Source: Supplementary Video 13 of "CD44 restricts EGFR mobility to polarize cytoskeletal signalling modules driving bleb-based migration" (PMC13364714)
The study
The authors squeeze A375M2 human metastatic melanoma cells to a height of 3 µm between low-adhesion (PLL-g-PEG coated) surfaces. Under these conditions many cells push out large pressure-driven protrusions called blebs; a single elongated bleb lasting more than 25 min is called a leader bleb. They use live imaging, perturbations and modelling to ask how such blebs become and stay polarized.

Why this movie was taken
To follow CD44, a large transmembrane protein that can be linked to the cortical actin under the membrane by ERM proteins, while a bleb starts and lengthens. The cell expresses CD44-GFP, with no other treatment mentioned. Single panel, live confocal imaging. Colour codes GFP intensity, not different markers: dark blue is low, then green, yellow and white for high (colour bar 146 to 2655). The file opens with a text card. A clock in minutes is printed, reading 12:00 in the last frame; the frame interval is not stated. Scale bar 10 µm.

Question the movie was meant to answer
How is CD44-GFP distributed over the cell and its bleb as the bleb forms and elongates, and does this change over time?

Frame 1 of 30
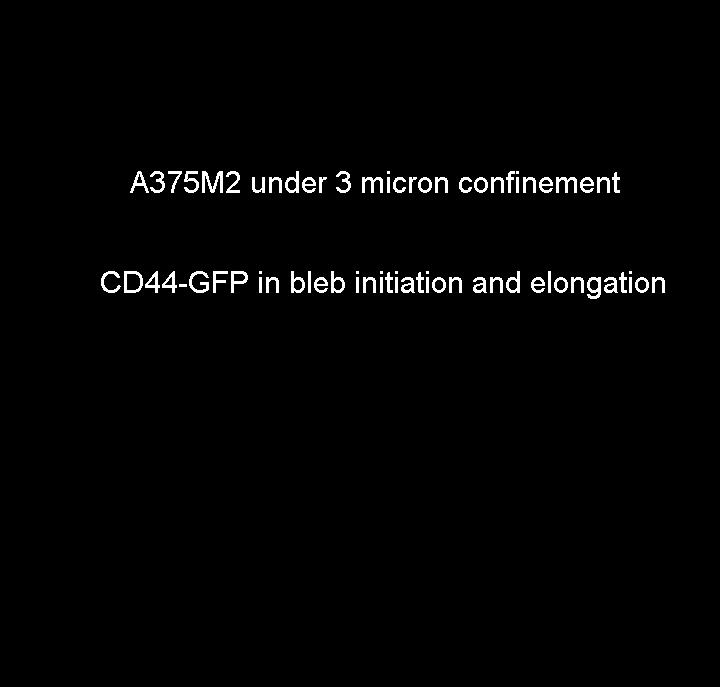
A melanoma cell squeezed to 3 µm between surfaces it can barely grip is driven mainly by internal pressure. Myosin II pulls on the actin cortex beneath the plasma membrane and pressurizes the cytoplasm; where the cortex tears or the membrane comes loose from it, cytoplasm pushes the bare membrane outward as a bleb. Known work on blebs shows that a new cortex then reassembles under that membrane, and the bleb either retracts or, under confinement, can persist and elongate, with cortical actin flowing from its tip toward the cell body.

CD44 spans the membrane, and ERM proteins can tether its cytoplasmic tail to cortical actin. CD44-GFP therefore reports where this protein sits, though not directly whether it is tethered. If it diffuses freely, it should spread quickly over fresh bleb membrane; if it is coupled to flowing cortex, it could be swept rearward, leaving the tip depleted and the base or cell body enriched. Membrane folds or stacked membrane could also raise the signal locally, without any true enrichment.

This frame is only a title card naming the cells, the confinement and CD44-GFP in bleb initiation and elongation. No cell is visible, so its starting state and CD44 distribution remain unknown.

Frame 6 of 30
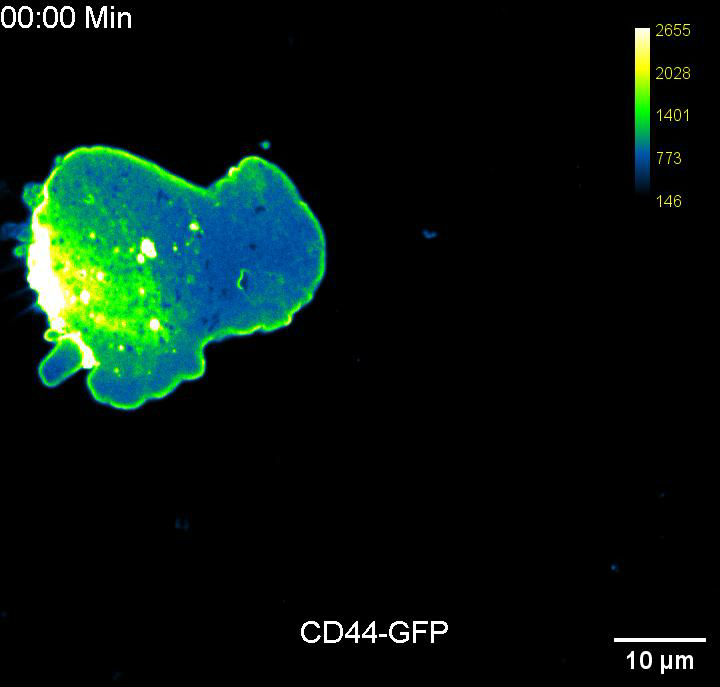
At time zero the cell is already polarized, both in shape and in CD44. A broad bleb bulges from one side, while CD44-GFP is most concentrated along the opposite edge, where the signal reaches the top of the scale and short protrusions stick out. Cortical flow away from the bleb could have gathered cortex-linked CD44 there, but folded membrane at a contracted rear would also look bright.

The broad bleb is not devoid of CD44: its membrane carries a thin, continuous rim, stronger in patches along its scalloped flanks. A small blunt bleb near the rear has a fainter rim but a very bright band across its base. Its membrane has probably ballooned out while much CD44 stayed with the old cortex, though piled-up membrane is possible.

Bright puncta in the cell body are probably endosomes or secretory compartments, and the diffuse haze may include membrane above and below the focal plane. One time point cannot show whether CD44 is moving.

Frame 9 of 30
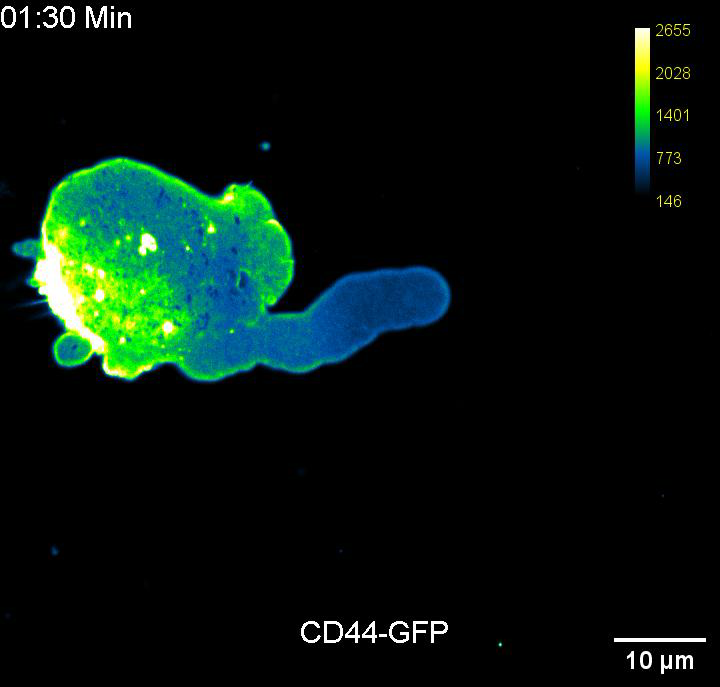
The cell has launched a new bleb, not from the front of the broad bleb but from the notch on its flank. The new bleb extends roughly 18 µm within 30 s, then about 9 µm in the next 30 s. That burst fits pressurized cytoplasm pouring through a weak spot in cortex or membrane attachment, faster than actin polymerization usually drives protrusion. The broad bleb and adjoining lobe shrink as it grows, suggesting that they supply volume.

CD44 enters the new membrane sparsely: its rim is faint and the signal falls toward the tip, while the rear cap stays saturated. At 1:00 a CD44 line still crosses the bleb's base along the old cell edge; by 1:30 it has largely faded, probably as the abandoned cortex came apart. Cortex-tethered CD44 may have been held back, but slow diffusion into rapidly added membrane could also explain the gradient. In the shrinking lobes CD44 brightens, probably because their membrane is crowding or folding.

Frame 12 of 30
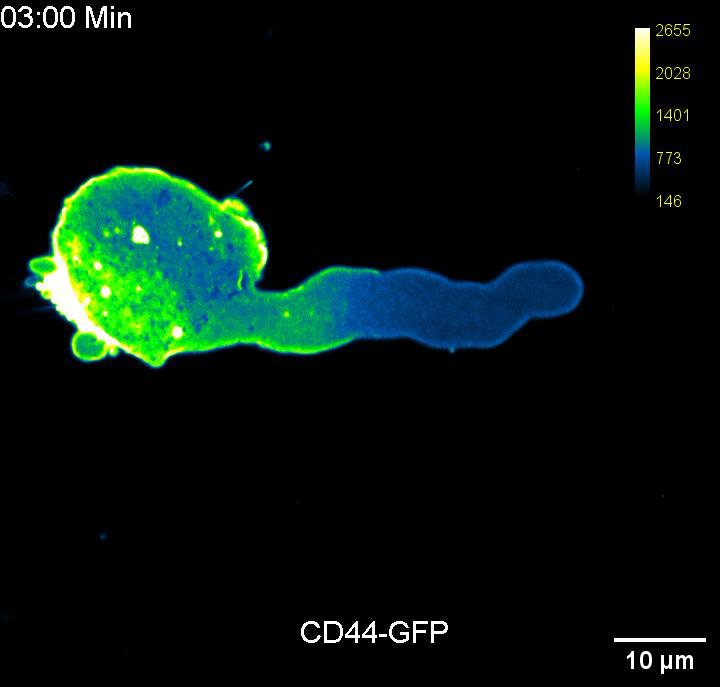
The bleb keeps lengthening but slows: its tip advances about 7 µm, then 4, then 3 in successive 30 s steps. The driving pressure has probably dropped, or new cortex is stiffening the bleb wall. Growth looks piecemeal, with a narrower bulge emerging at the tip, as if the weakest stretch of wall yields next. The old broad bleb keeps collapsing into a crumpled, CD44-rich edge, still consistent with it giving up volume.

CD44 now begins to divide the bleb into two zones. The segment beside the cell body brightens in both rim and interior haze, while the distal part stays dim and fades further. The colour scale makes the border look abrupt, but the signal falls about twofold over roughly 7 µm, so this is still a steepening gradient. Slow diffusion into fresh membrane could leave such a gradient after two minutes; tethering to reassembled cortex is possible but not yet required. The transition shifts about 2 µm tipward while falling farther behind the tip, and the bleb's total CD44 rises as the body's falls. CD44 has therefore probably moved in from the body. Rearward flow along the distal bleb is not directly visible. The rear cap stays saturated, so any gain there is unreadable.

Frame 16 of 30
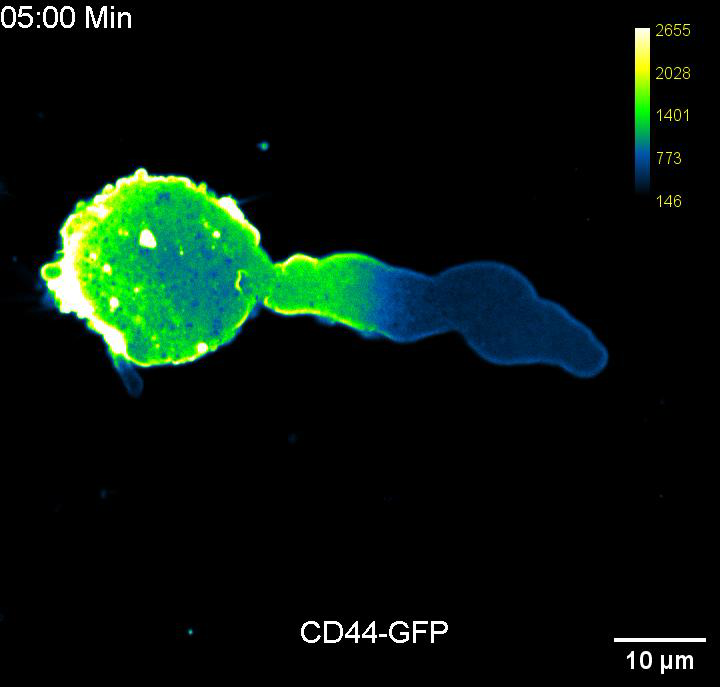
The cell is now reshaping rather than surging. The body rounds up as its crumpled lobe is absorbed, and the bleb's neck narrows from about 6 to 4 µm, probably by actomyosin contraction. Cytoplasm probably keeps moving outward: the distal bleb swells, then buds sideways, displacing the tip about 8 µm while the bleb gains only a few micrometres in length.

CD44 separation deepens. The proximal segment brightens strongly, while the larger distal part fades further, so bleaching alone cannot explain the change. The transition between them persists but has shifted about 3 µm tipward, which argues against simple rearward sweeping of this boundary. Local compaction and CD44 entering from the body could both contribute, with membrane expansion diluting the distal pool.

At the rear, saturation spreads along a bumpier edge, where folding may add to real accumulation. A small new bleb there is also CD44-poor despite its bright surroundings, suggesting that low CD44 marks freshly expanded membrane rather than the leading end specifically.

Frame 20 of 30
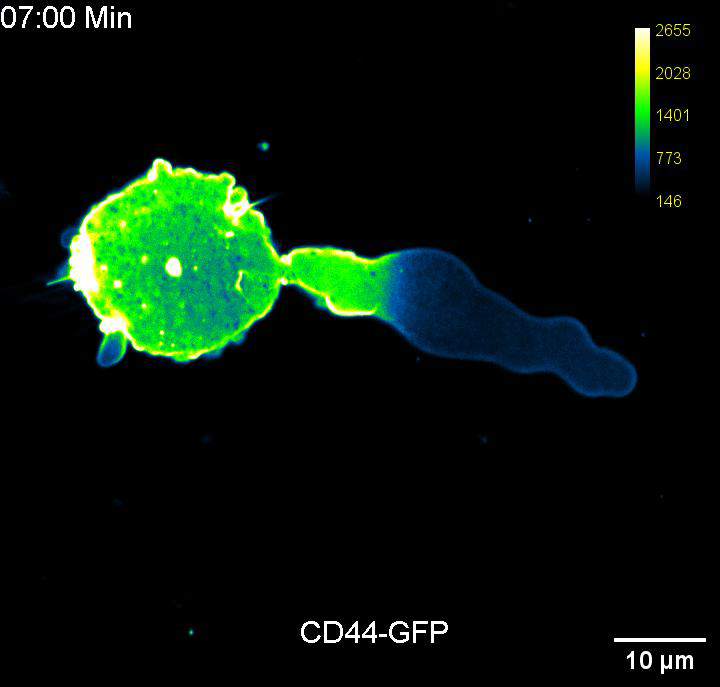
The bleb now appears to work as a rearward conveyor, reshaping without taking in more volume: its projected area stays near 297 µm² under the fixed ceiling. Its swelling and the waist behind it travel about 6 µm toward the body, while the tip creeps forward about 4 µm and buds new bulges. Cortical actin flowing from tip to neck, as known in leader blebs of these cells (PMC8253594), could carry the wall this way, though a travelling contraction could too.

The CD44 step drifts only about 1 µm tipward and keeps its distance from the neck. The intermediate zone ahead of it collapses, so the step steepens as the proximal segment brightens. That segment's summed signal barely changes while its area shrinks by about 15%, so the brightening is mostly compaction rather than arrival of CD44. Steepening against diffusion is the best sign so far that something restrains CD44, such as converging flow packing cortex-tethered molecules; the step need not move with the wall.

The neck tightens from about 4 to 2 µm, probably through actomyosin constriction (myosin concentrates at leader bleb necks, PMC8253594), and could now hinder exchange with the body. The body shifts about 2 µm forward and its saturated cap compacts. The small rear bleb brightens at its base but stays dim at its tip, echoing the large one.

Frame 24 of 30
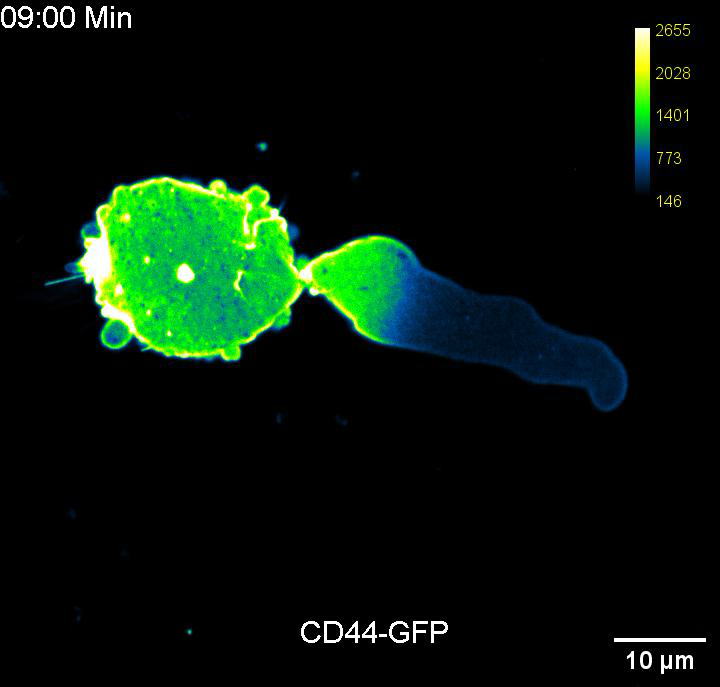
The bleb has stopped lengthening: its tip barely advances before drawing back slightly and bending sideways, while the body and neck move forward about 2 µm. The bleb thus shortens modestly, suggesting forward outflow no longer exceeds rearward transport and contraction.

The swelling travels another 5 µm or so toward the body, crossing into the CD44-rich segment, while the CD44 step drifts only 1–2 µm tipward. Shape and CD44 boundary therefore move independently, as rearward-flowing cortex beneath fluid membrane could allow, though a contraction wave remains possible. The proximal segment widens from about 7 to 11 µm and its summed CD44 rises by about a tenth. The distal bleb loses a similar amount and the bleb's total stays nearly level, so transfer across the step can account for the gain without net entry from the body, whose neck is pinched to a saturated point.

Apart from the compact rear cap, the body's interior has become almost even, its front nearly as bright as its rear. The small rear bleb rounds up and its rim brightens all around, showing that CD44 can repopulate a depleted bleb, perhaps as cortex rebuilds. The large bleb's distal membrane remains depleted, implying active maintenance or restricted entry.

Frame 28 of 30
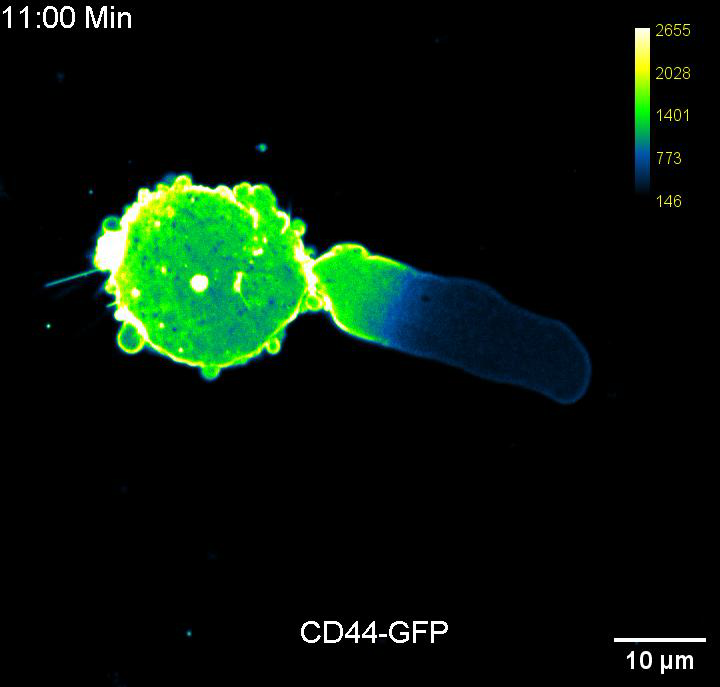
The bleb is now retracting and thickening rather than growing. Its tip withdraws about 4 µm, at roughly 1 µm per 30 s, while the body moves 1–2 µm forward. The bent, narrow tip is reabsorbed into a smooth, broader distal segment. Most of its contents are redistributed within the bleb, whose projected area falls only about 5%; the body grows by a similar amount, so a little cytoplasm probably returns to it.

The swelling moves another 3–4 µm to the body, and the neck reopens by 2–3 µm, so that constriction was temporary. A CD44-bright band still crosses the junction, perhaps folded membrane or dense cortex.

The CD44 step barely moves and stays fairly sharp, and the distal membrane stays dim. A small signal-poor spot drifts toward the body at about 1 µm per 30 s and passes from the dim zone into the bright one, so bleb material crosses a boundary that stays put. Depletion outlasts elongation, so dilution by fresh membrane cannot be its only cause; continuing rearward transport or retention on proximal cortex is likelier. The proximal segment shortens from about 11 to 9 µm and its summed CD44 falls by nearly a fifth while the body's rises, so some CD44 has probably passed back through the neck.

Meanwhile the body rounds up and small blebs come and go around it, consistent with high cortical tension. Most have clear CD44 rims, unlike the large bleb's distal membrane.

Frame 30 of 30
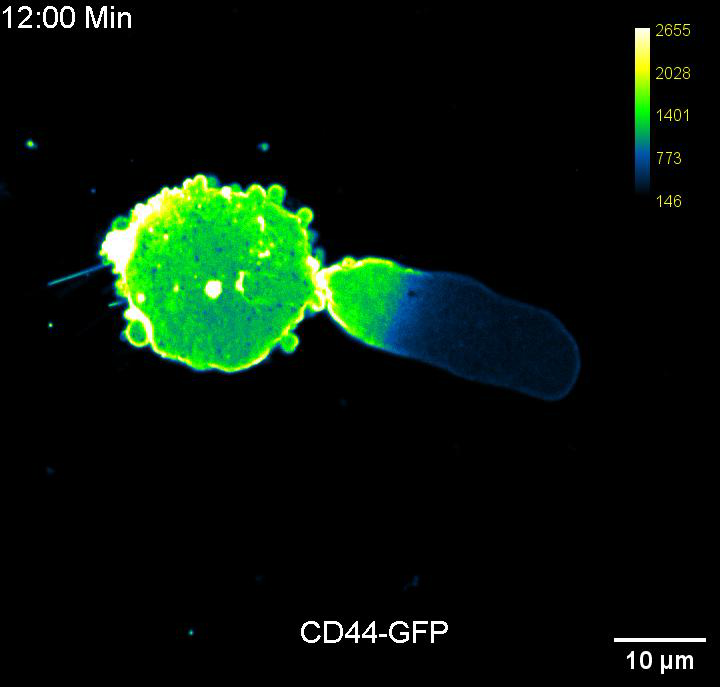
The bleb is still being drawn back, but more slowly: its tip withdraws about 0.5 µm per 30 s, half the earlier rate, while the body advances about 1 µm. The neck narrows again by about 1 µm at most, so its width probably fluctuates with local contraction, although the small bright blebs crowding the junction blur its edges.

The CD44 step stays almost in place, yet the distal wall's shoulder and a small signal-poor spot move about 1.5 µm toward the body. This supports rearward transport toward a boundary held in place, although the spot could be an organelle carried by cytoplasm. The distal membrane remains depleted and, if anything, fades slightly.

Small body blebs keep turning over, and the rear's saturated CD44 signal spreads along its edge, where folding may contribute. Over the movie, CD44 entered the bleb sparsely, then became sharply partitioned between its base and distal membrane. Cortical tethering and flow remain likely contributors, unproven without actin or ERM markers.

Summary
Internal pressure, probably generated by myosin II contraction, drives cytoplasm out through a weak site in the confined cell's edge. At 0:00 the cell is already polarized, with CD44 concentrated opposite a broad bleb. By 1:30 a new bleb has burst from that bleb's flank, growing roughly 27 µm within about a minute. The old lobe shrinks while whole-cell projected area stays constant, so the new bleb is filled from within. CD44 enters sparsely. Extension slows by 3:00; by 5:00 the body has rounded and the bleb has a narrow neck. The proximal segment brightens while the distal part fades, turning a shallow gradient into a sharp step by about 7:00. From 5:00 to 9:00 the swelling travels toward the body, consistent with rearward cortical flow. Extension stops around 8:00, and the bleb shortens and thickens through 12:00, returning a little volume and CD44 to the body. Restraint of CD44 by proximal cortex, with or without rearward flow, fits best, but actin, ERM proteins and flow were not imaged here.

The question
CD44 is unevenly distributed, and its distribution changes. It starts concentrated at the rear (frame 6), enters the new bleb as a weak gradient falling toward the tip (frames 9–12), then separates into a bright proximal segment and a dim distal one (frames 16–20). The contrast grows from about 2-fold at 3:00 to 5–6-fold by 7:00–9:00 and persists during retraction (frames 28–30). The distal membrane keeps a faint rim, so it is depleted, not empty. Meanwhile the body interior evens out, leaving only a compact bright rear cap. Total signal falls only about 6% over the movie, so bleaching does not explain the pattern.

The movie answers the descriptive question clearly for this cell. The mechanism is only partly addressed. Rear saturation hides further gains, folding may raise signal, and about 11 minutes of bleb life cannot establish a leader bleb.

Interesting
1. The CD44 step stays within about 1 µm of one place from 7:00 to 12:00, while the body advances and bleb material moves rearward, one signal-poor spot crossing the step. In companion recordings of other cells from this study, EGFR-GFP shows a similar step but a lipid-anchored membrane marker is nearly even, so membrane piling alone is unlikely. Actin flows rearward in these blebs, yet an EGFR gradient remained in a jasplakinolide-treated cell and bleaching there was read as tipward membrane flow. The step could mark converging flow, a diffusion barrier, or both. The observation is strong, the cause uncertain. Image CD44, actin and ERM proteins together, bleach across the CD44 step, and compare CD44 lacking its ERM-binding site, with jasplakinolide.

2. Small body blebs often have bright CD44 rims, and one rear bleb's tip rim brightened about threefold between 5:00 and 9:00, whereas the large bleb's distal membrane stayed dim. Cortex repair may repopulate small blebs while flow or distance keeps the large one depleted. I am moderately confident. Compare recovery after bleaching across bleb sizes, with and without myosin inhibition.

3. A thin CD44-positive fibre behind the body keeps its outer end nearly fixed from 7:00 to 12:00 as the rear edge moves about 5 µm away. It is probably a retraction fibre held by residual adhesion, perhaps through hyaluronan. Confidence is moderate. Test with adhesion markers, hyaluronidase or laser cutting.

